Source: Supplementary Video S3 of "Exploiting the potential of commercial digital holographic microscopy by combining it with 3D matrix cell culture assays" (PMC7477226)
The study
The authors test whether a commercial label-free digital holographic microscope (HoloMonitor M4) and its software can be used on living cells in Matrigel, a gel of extracellular matrix proteins, and measure cell shape, proliferation and movement there.

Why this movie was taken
It is one of three movies comparing culture conditions (uncoated surface, 1% Matrigel, 50% Matrigel); this one is the 50% condition. U2OS cells were left to attach to an uncoated well for about 1 h, then covered with a 50% Matrigel layer that set into a thick gel, with medium on top. There is no dye or fluorescent marker: the image is reconstructed from the phase shift of laser light, and colour (black-cyan-yellow-white, bar 0 to 11 µm) gives optical thickness. Single panel, 2D view, 20x objective; one image every 15 min for 16 h. No clock is printed; the image field is about 500 x 500 µm.

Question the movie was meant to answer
Can single cells be made out and followed through a thick Matrigel layer, and what are their shape, thickness, division and movement like in it?

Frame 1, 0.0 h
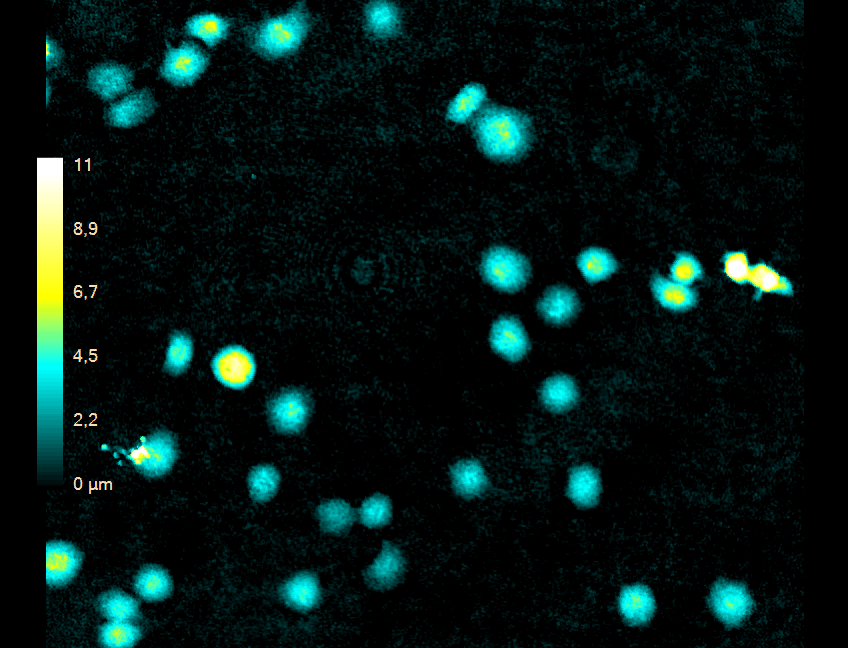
These U2OS cells, from a human osteosarcoma, are early in attachment: they have flattened onto the well floor but have not yet polarised for migration. Most of the roughly 30 cells are separate, rounded discs about 25-30 µm wide and only about 3-5 µm in optical thickness, with the thickest part central, probably over the nucleus, and few visible protrusions. That fits about an hour on an uncoated surface before the gel was added.

On a surface they can grip well, such cells spread through integrin adhesions and actin-driven lamellipodia, then crawl by pulling on those adhesions; in the authors' uncoated movie, where little ligand is offered, isolated cells hardly crawl. Here the 50% Matrigel, rich in laminin and collagen IV, gives their upper surfaces ligand to grip, but it is a mesh they must deform, degrade or squeeze through. The experiment asks whether they can still elongate, move and divide there. Contrast comes from the cells' dry mass, mostly protein, delaying light more than the gel does, so thickness also depends on refractive index.

One compact, round cell reaches about 8-9 µm; it may be rounding for mitosis or poorly attached. Touching pairs may be sisters or chance neighbours. An irregular pair near or above 11 µm could be dying or piled-up cells, and the granules beside another cell are probably debris; later frames must decide.

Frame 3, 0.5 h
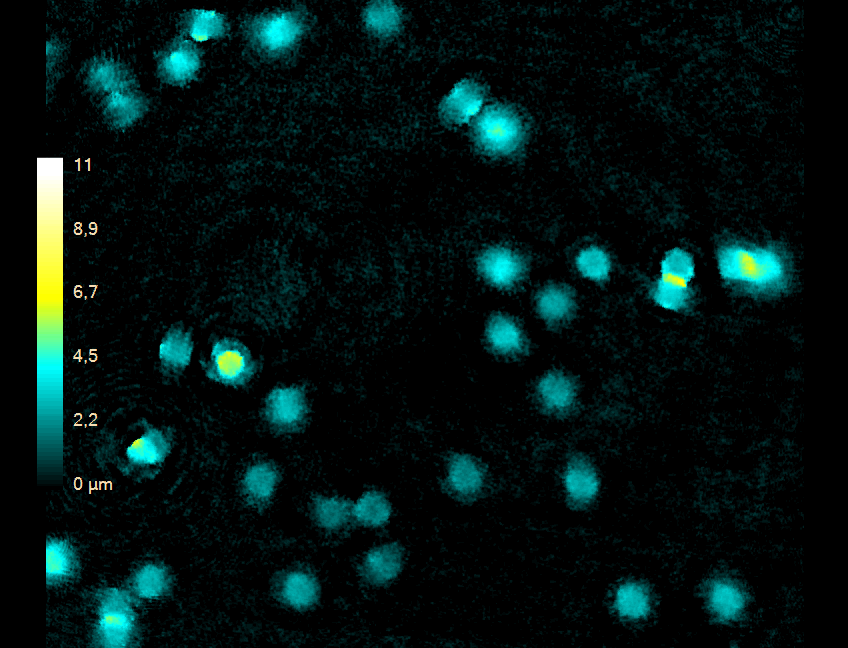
The cells have stayed where they attached: none has visibly crawled, divided or sent out a stable protrusion in this half hour, and the neighbour arrangement is unchanged. That is consistent with adhesion still maturing while the cells meet a fresh gel, though it is too short to call them trapped.

The drop in optical thickness in nearly every cell, most now about 2-4 µm, is probably not flattening: it comes abruptly after 0.3 h, together with blurred edges and fringes, as expected from a focus shift, perhaps while the gel settles. The thick band between two touching cells is likewise probably their blurred signals overlapping, not a division plane.

The very thick irregular pair is different: it broadened and softened by 0.3 h while its neighbours stayed sharp. Those cells may have shifted in height or begun to spread; death remains possible. The compact round cell is still the thickest single cell and has not divided, so mitosis is unconfirmed.

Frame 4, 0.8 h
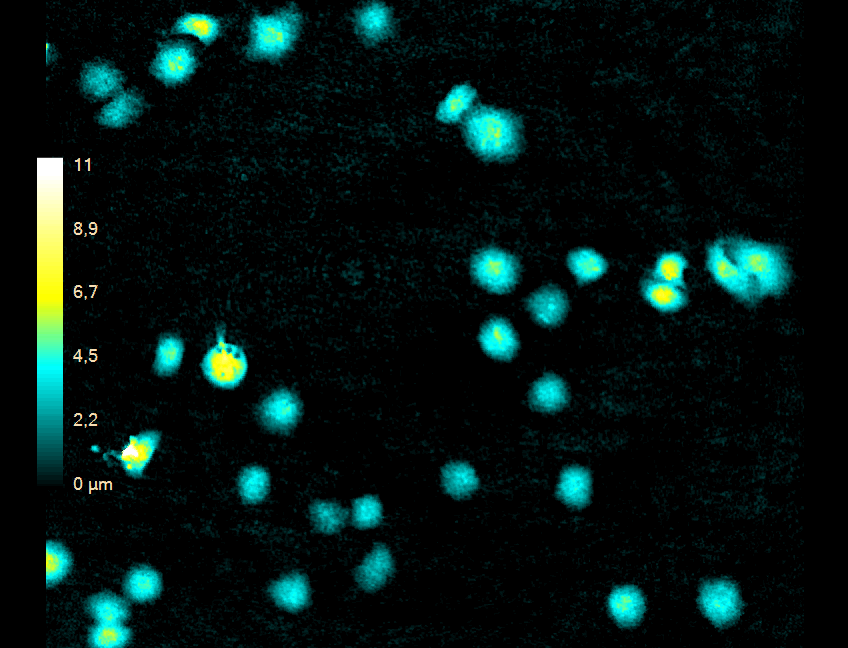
The cells are still settling rather than migrating. Optical thickness is back to about 3-5 µm in most of them and their edges are sharp again, so the earlier dip was indeed probably focus and not flattening. They share one small displacement, which is stage or gel drift, and the neighbour arrangement is intact. A few outlines are now oval or drawn to a blunt corner, possibly the first uneven adhesion or protrusion, though no cell has a stable leading edge.

The touching pair now shows two separate thick centres, about 6-7 µm, with no band between them, which supports overlap over a division plane. The irregular pair resolves into two broad cells of about 4-6 µm, split by a cleft; that favours spreading or settling over death.

The compact round cell remains single, with small pits and a thin strand at one edge, perhaps blebs or a retraction fibre; mitosis is still unproven. The cell beside the granules is angular and locally reaches 11 µm, so debris on it or early damage are both possible.

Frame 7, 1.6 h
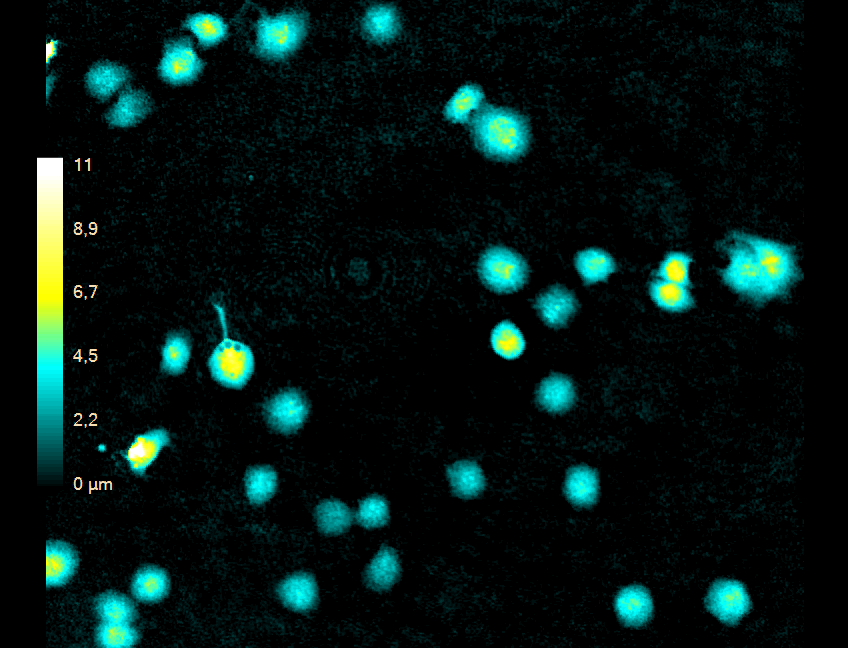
One cell in the central cluster has abruptly rounded up while most others stay spread and in place. Between 1.3 and 1.6 h it contracts from an oval to a smaller, sharp-edged body as its centre thickens from about 5 to 7 µm. Thicker over a smaller footprint suggests the same mass pulled inward. Mitotic entry is a good candidate: in other adherent cells, RhoA-driven myosin tension stiffens the cortex as adhesions dismantle. Detachment or early apoptosis could look similar; cleavage into two would decide.

The compact round cell is extending a thin process, now about 25-30 µm long, while its body stays put apart from shared drift. This outgrowth argues against my retraction-fibre reading and against mitosis. The persistent pits at its base are perhaps fluid-filled vacuoles. A large cell nearer the field's edge shows a fainter strand, so protrusion into or beneath the gel seems to precede crawling.

The irregular pair's cleft has closed and its margin is ragged, probably from overlap and active spreading.

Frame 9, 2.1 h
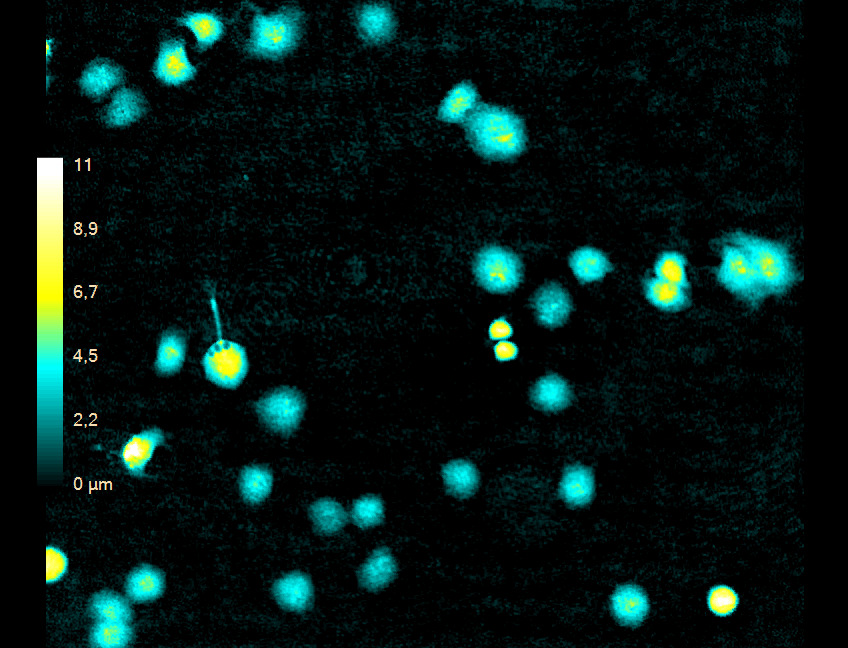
The cell that was rounding in the central cluster has divided, confirming mitosis over detachment or apoptosis. By 1.8 h it was a sharp-edged disc about 20 µm wide, crossed by a bar of greatest optical thickness. This is probably the metaphase plate edge-on, because condensed chromosomes are dense. By 2.1 h two similar daughters, each about 14 µm across, lie on either side of where the bar was, as expected if an anaphase spindle pulled chromatids apart perpendicular to the plate and an actomyosin ring then cleaved the cell. Rounding to cleavage took roughly 30-45 min, so the gel did not prevent either step here.

An isolated cell rounded abruptly by 1.8 h, shrinking from about 29 to 20 µm wide and thickening from 4-5 µm to near 11 µm by 2.1 h. A cell cut by the field's edge then rounded too. Both are probable mitoses, awaiting cleavage. Most neighbours remain spread and in place, and the thin process persists.

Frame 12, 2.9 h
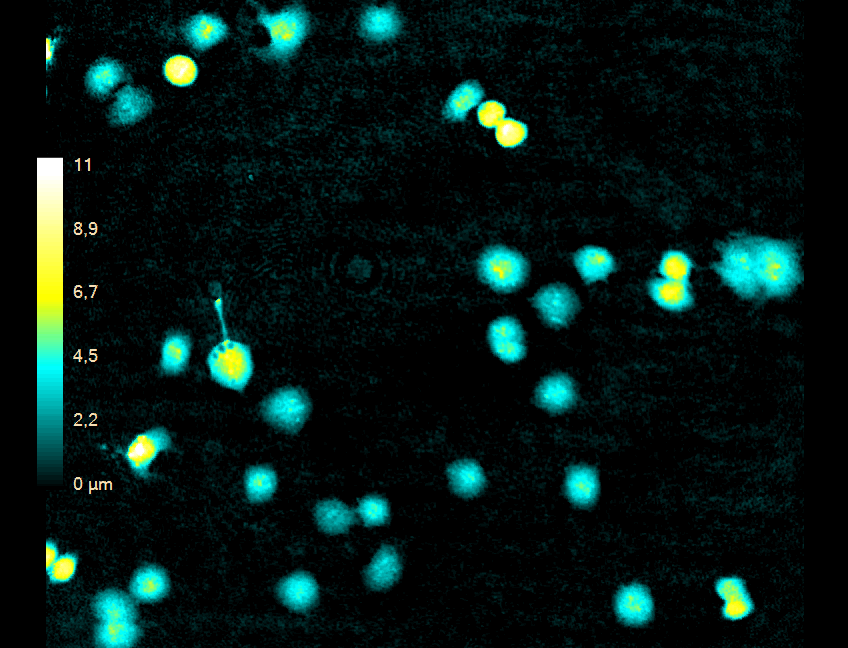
Division is now the main activity in this culture, and the first daughters are already flattening again. The isolated round cell cleaved by 2.4 h and the cell cut by the field's edge by 2.9 h, so both suspected mitoses are confirmed. The larger cell of the upper touching pair was still broad at 2.4 h, but by 2.6 h had contracted and thickened to near 9-10 µm around a dense bar, probably the metaphase plate. By 2.9 h two round daughters lie on either side of where the bar was, so anaphase and cleavage took about 15 min or less.

The central daughters widened and thinned to about 4 µm by 2.9 h while staying in contact. Re-spreading suggests cortical tension fell and adhesions re-formed once cytokinesis ended.

A cell in the upper cluster has also rounded since 2.4 h, probably for mitosis, but has not cleaved. Non-dividing cells remain in place. The thin process persists with a thicker tip at 2.9 h, perhaps transported material.

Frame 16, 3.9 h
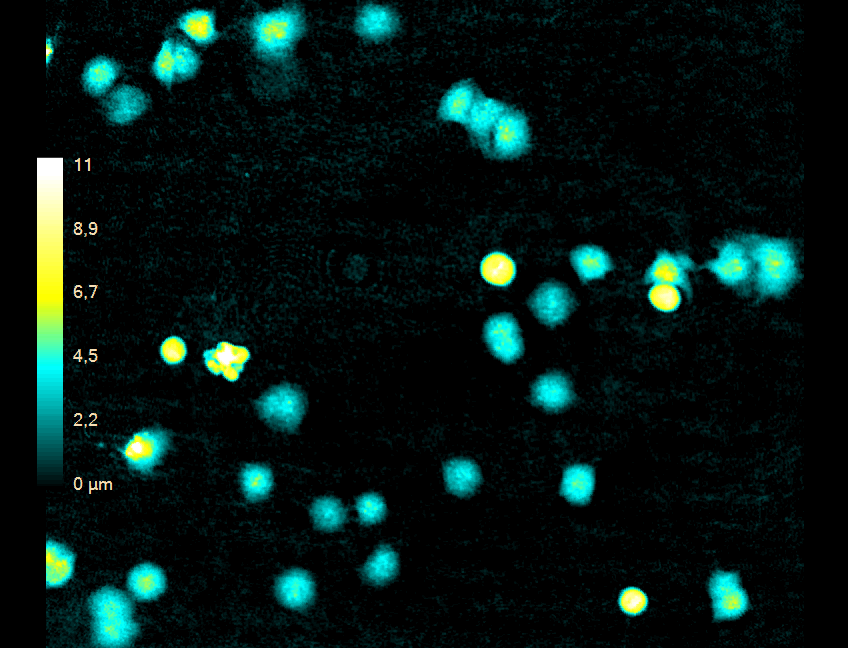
The culture now shows its first probable cell death, while division continues around it. The compact cell kept its process until 3.4 h, but by 3.7 h the process was gone and the body had broken into dense lobes, locally near or above 11 µm; by 3.9 h the lobes were fewer and larger. This suggests apoptotic blebbing, in which caspase-activated ROCK drives cortical contraction, though secondary necrosis cannot be excluded. Its pits may have been early damage.

The rounded upper-cluster cell cleaved by 3.1 h, confirming mitosis, and its daughters are re-spreading. In the upper trio, the new daughters thinned from 8-10 to about 4-5 µm; their margins curved around a gap by 3.4 h and mostly filled it by 3.9 h, so spreading extends into free space.

Four more cells rounded abruptly, two by 3.7 h and two by 3.9 h. These are probable mitoses, not yet cleaved. One cell of the irregular pair now tapers toward its neighbour, and the pair's cleft is visible again.

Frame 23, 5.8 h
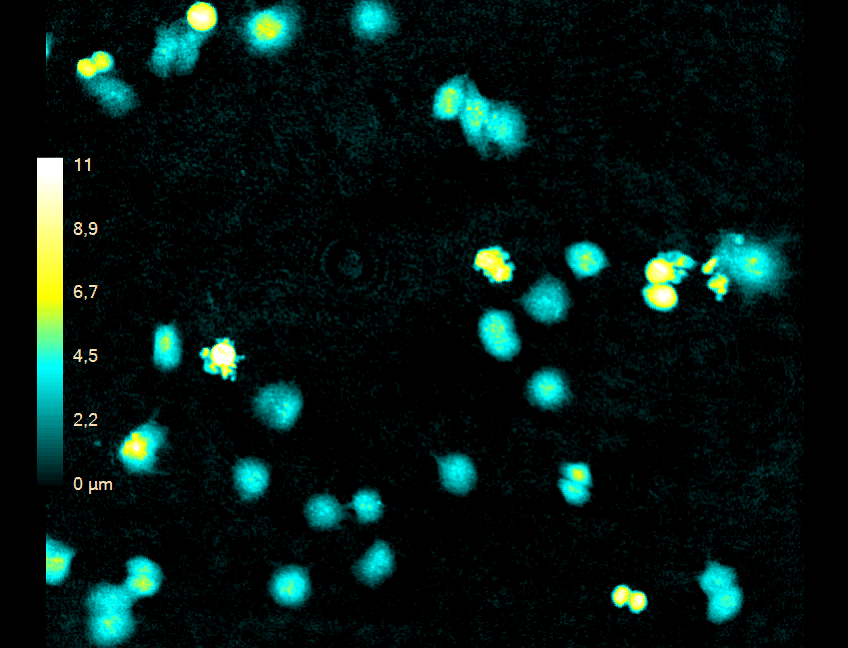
Division is still spreading through the culture, but deaths are now appearing beside it. Five cells cleave cleanly. One beside the blebbing cell split by 4.2 h and its daughters had flattened by 4.7 h; an upper-left cell rounded by 4.7 h and split by 5.5 h. One lower cell cleaved only by 5.8 h, about 2 h after rounding, perhaps because the spindle checkpoint delayed anaphase. In the upper cluster, a cell already 7-8 µm thick pulled in its corners by 5.0 h and is now a smooth disc about 18 µm wide and 10 µm thick, probably in mitosis but uncleaved.

Not all outcomes are normal. The central cell cleaved by 4.5 h, yet its daughters never re-spread and had broken into lobes by 5.8 h, suggesting post-mitotic apoptosis, though vigorous blebbing could recover. The tapered cell of the irregular pair stretched toward its neighbour, then collapsed into dense fragments by 5.5 h, probably dying, while its partner stays spread. Their neighbouring mitotic cell turned irregular at 4.7 h, then two round bodies lay there; division, failed cytokinesis and rounding of the adjacent cell cannot be separated.

The first dying cell is now a dense core ringed by small beads, supporting apoptosis.

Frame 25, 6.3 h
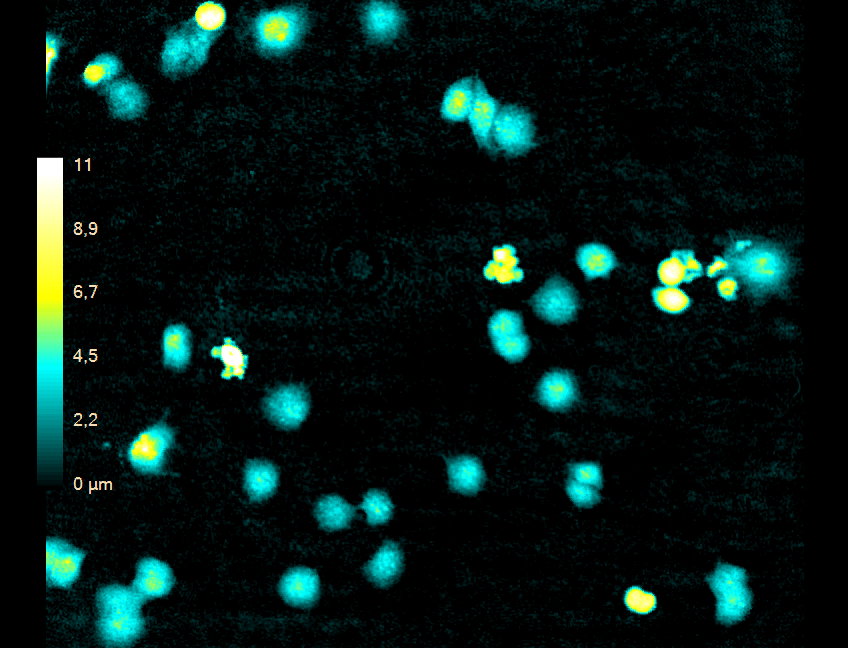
The newest division in the lower field is not separating smoothly. Its two round daughters had a narrow waist at 5.8 h, but by 6.0 h the waist had filled to the daughters' full width and by 6.3 h they form one dense, bean-shaped body with only a shallow dip. The furrow may have regressed, leaving a binucleate cell, although daughters pressed together or overlapping would look the same.

Other daughters are recovering, not always in step. In the upper-left pair one sister has thinned to about 4-5 µm while the other remains near 7-8 µm, so adhesion and cortical relaxation probably differ between sisters. An older pair in the lower field has evened out at about 4-5 µm, with its cleft intact.

The rounded upper-cluster cell has not cleaved an hour after rounding and its centre now reaches 11 µm, so its mitosis, if it is one, is slow.

The lobes of the collapsed central daughters keep rearranging without re-spreading, which favours apoptosis over transient blebbing. The first dying cell's core has become elongated, with fewer beads. The two dense bodies near the irregular pair stay rounded, their fate still unclear. The spread cells remain in place apart from a shared drift.

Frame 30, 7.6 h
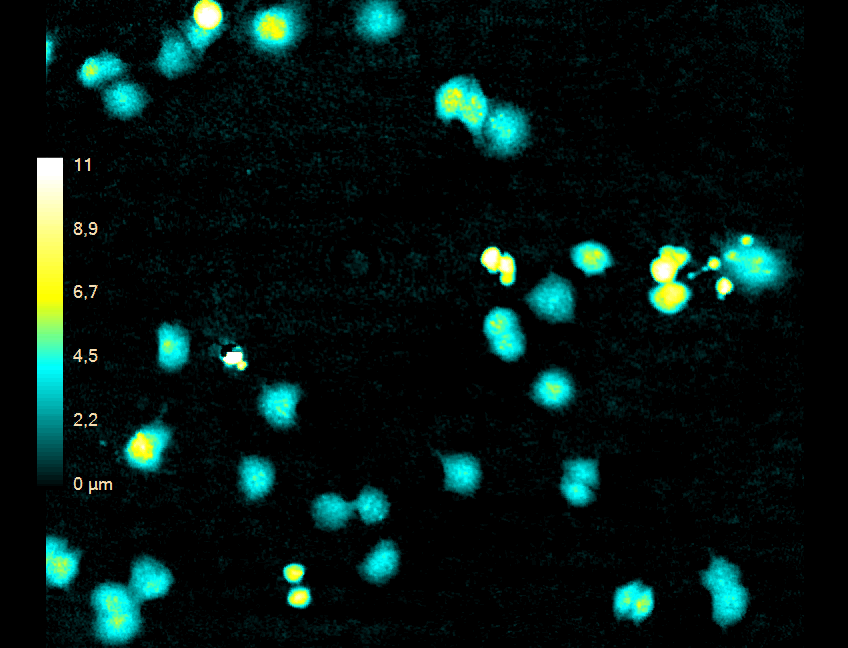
Division continues in the gel: a spread cell in the lower field began rounding by 6.6 h, became a compact body of about 8 µm by 7.1 h, and cleaved between 7.3 and 7.6 h. Its two similar daughters are separate and still round. Rounding to cleavage took about an hour, slower than the first division but shorter than the delayed one. The round upper-cluster cell is now delayed longer still: it has stayed a smooth disc, thicker than 11 µm at its centre, for more than 2 h.

The suspected failed division looks more like a success: the bean-shaped body became two lobes by 6.6 h, and both have flattened to about 4-6 µm. Daughters pressed together now fit better than furrow regression, though a binucleate cell is not excluded. The lagging upper-left sister has also thinned.

The collapsed central daughters separated into about four lobes at 7.1 h, then regrouped without spreading, so apoptosis remains likeliest. The first dying cell's core is smaller; its dark gap is perhaps a phase-reconstruction error. Beside the irregular pair, the lower round body has thinned from near 11 to about 8 µm, perhaps starting to re-spread. Intact cells show small corners or spikes but no clear crawling.

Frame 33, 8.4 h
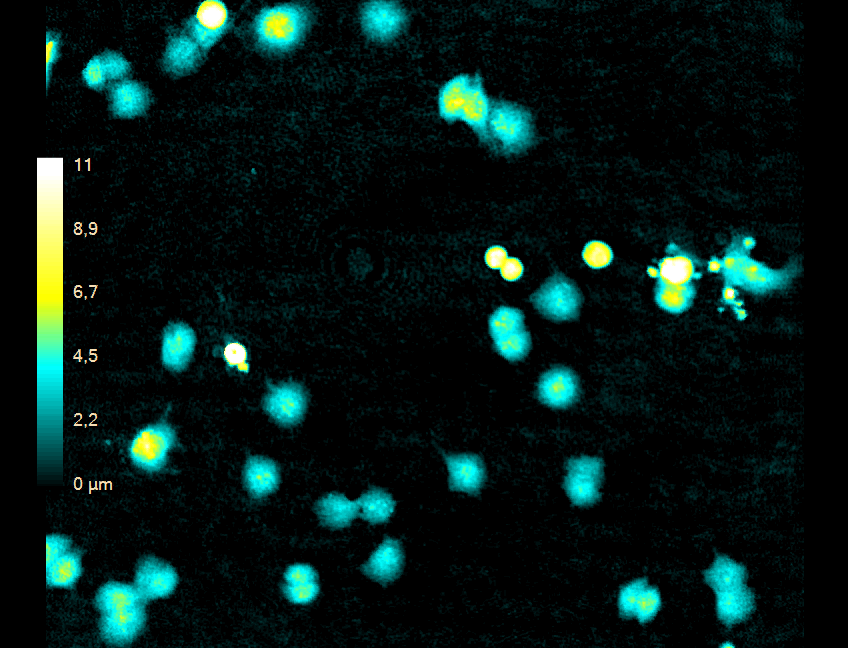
Mitotic entry and recovery continue side by side while the dying cells keep changing. Above the central cells, an oval cell about 5-7 µm thick contracts through 7.9 and 8.1 h into a sharp disc about 19 µm wide and 8-9 µm thick. Mitotic rounding is likely, but it has not cleaved. In the lower field, the newest daughters moved together and thinned from about 7-9 to 4-5 µm by 8.1 h, so post-mitotic flattening took about half an hour.

The collapsed central daughters became two smooth spheres by 7.9 h and stayed that way. Blebbing has stopped, perhaps because contractility is exhausted in death; cortical recovery remains possible, but neither is spreading. Beside the irregular pair, the upper dense body exceeds 11 µm and small beads appear around it at 8.4 h, favouring apoptosis, while the lower one keeps thinning at its rim.

The pair's spread survivor developed a curved, concave margin and a long extension by 8.1 h, which could be polarisation or partial retraction. Fragments beside it broke into smaller beads.

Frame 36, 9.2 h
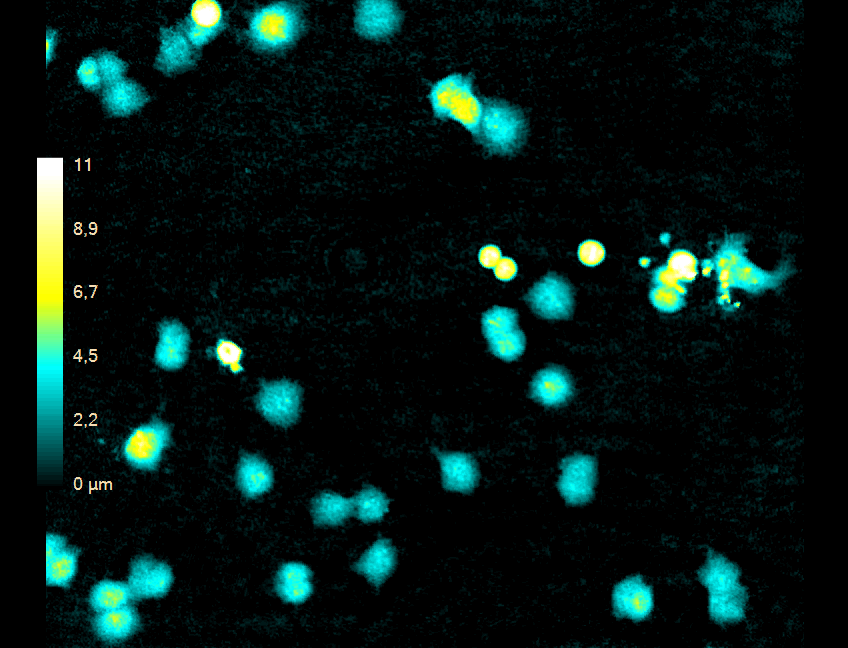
The rounded cell above the central group is tightening rather than dividing: it is still a sharp disc about 19 µm wide, has thickened to near 11 µm, and is uncleaved more than an hour after rounding. A prolonged spindle checkpoint could explain this, but detachment or early death is again plausible. The upper-cluster disc has now stayed round for about 4 h, so two cells are held in this state. No new cleavage occurs anywhere in this interval.

The main activity is around the dying cells. The dense body moves off its lower neighbour toward the spread survivor, exposing a smaller lobe between them, while beads separate from it. This supports continuing apoptotic fragmentation. The survivor broadens toward the fragments, and by 9.2 h the scattered beads lie in a row along its ragged front, with its tail still opposite. That favours polarisation over the retraction I considered. Actin-driven protrusion is probably gathering fragments; engulfment is possible but cannot be seen in this 2D view.

In the lower right, the daughters' cleft has faded into one body, so overlap or late fusion remains possible. The two central spheres are unchanged, which makes recovery less likely.

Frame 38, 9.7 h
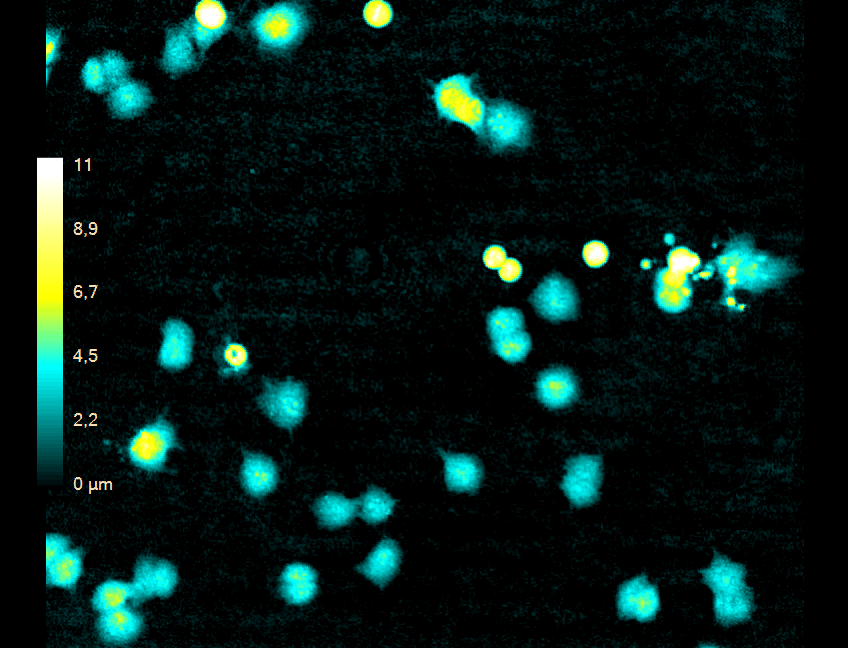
Mitotic entry resumes after the earlier lull. A spread cell at the upper edge of the field, about 26 µm wide and 4-5 µm thick, contracts by 9.4 h into a sharp disc about 20 µm wide and 8-9 µm thick. By 9.7 h it reaches about 10 µm and a denser streak crosses it, probably a metaphase plate seen edge-on, as in earlier dividing cells. It has not cleaved, so division is unconfirmed. The rounded cell above the central group still has not cleaved about 1.5 h after rounding, nor has the upper-cluster disc after more than 4 h, making arrested mitosis or early death more likely in both.

The spread survivor fills in its concave side and becomes a broad, tapered wedge, probably by actin-driven spreading. Beads remain along its front, with no clear evidence of uptake. The dense body beside it keeps changing shape, its lobes again crowding the lower cell.

The first dying cell's core now appears as a ring and its attached bead is gone. The dark centre may be a phase-reconstruction error rather than a cavity.

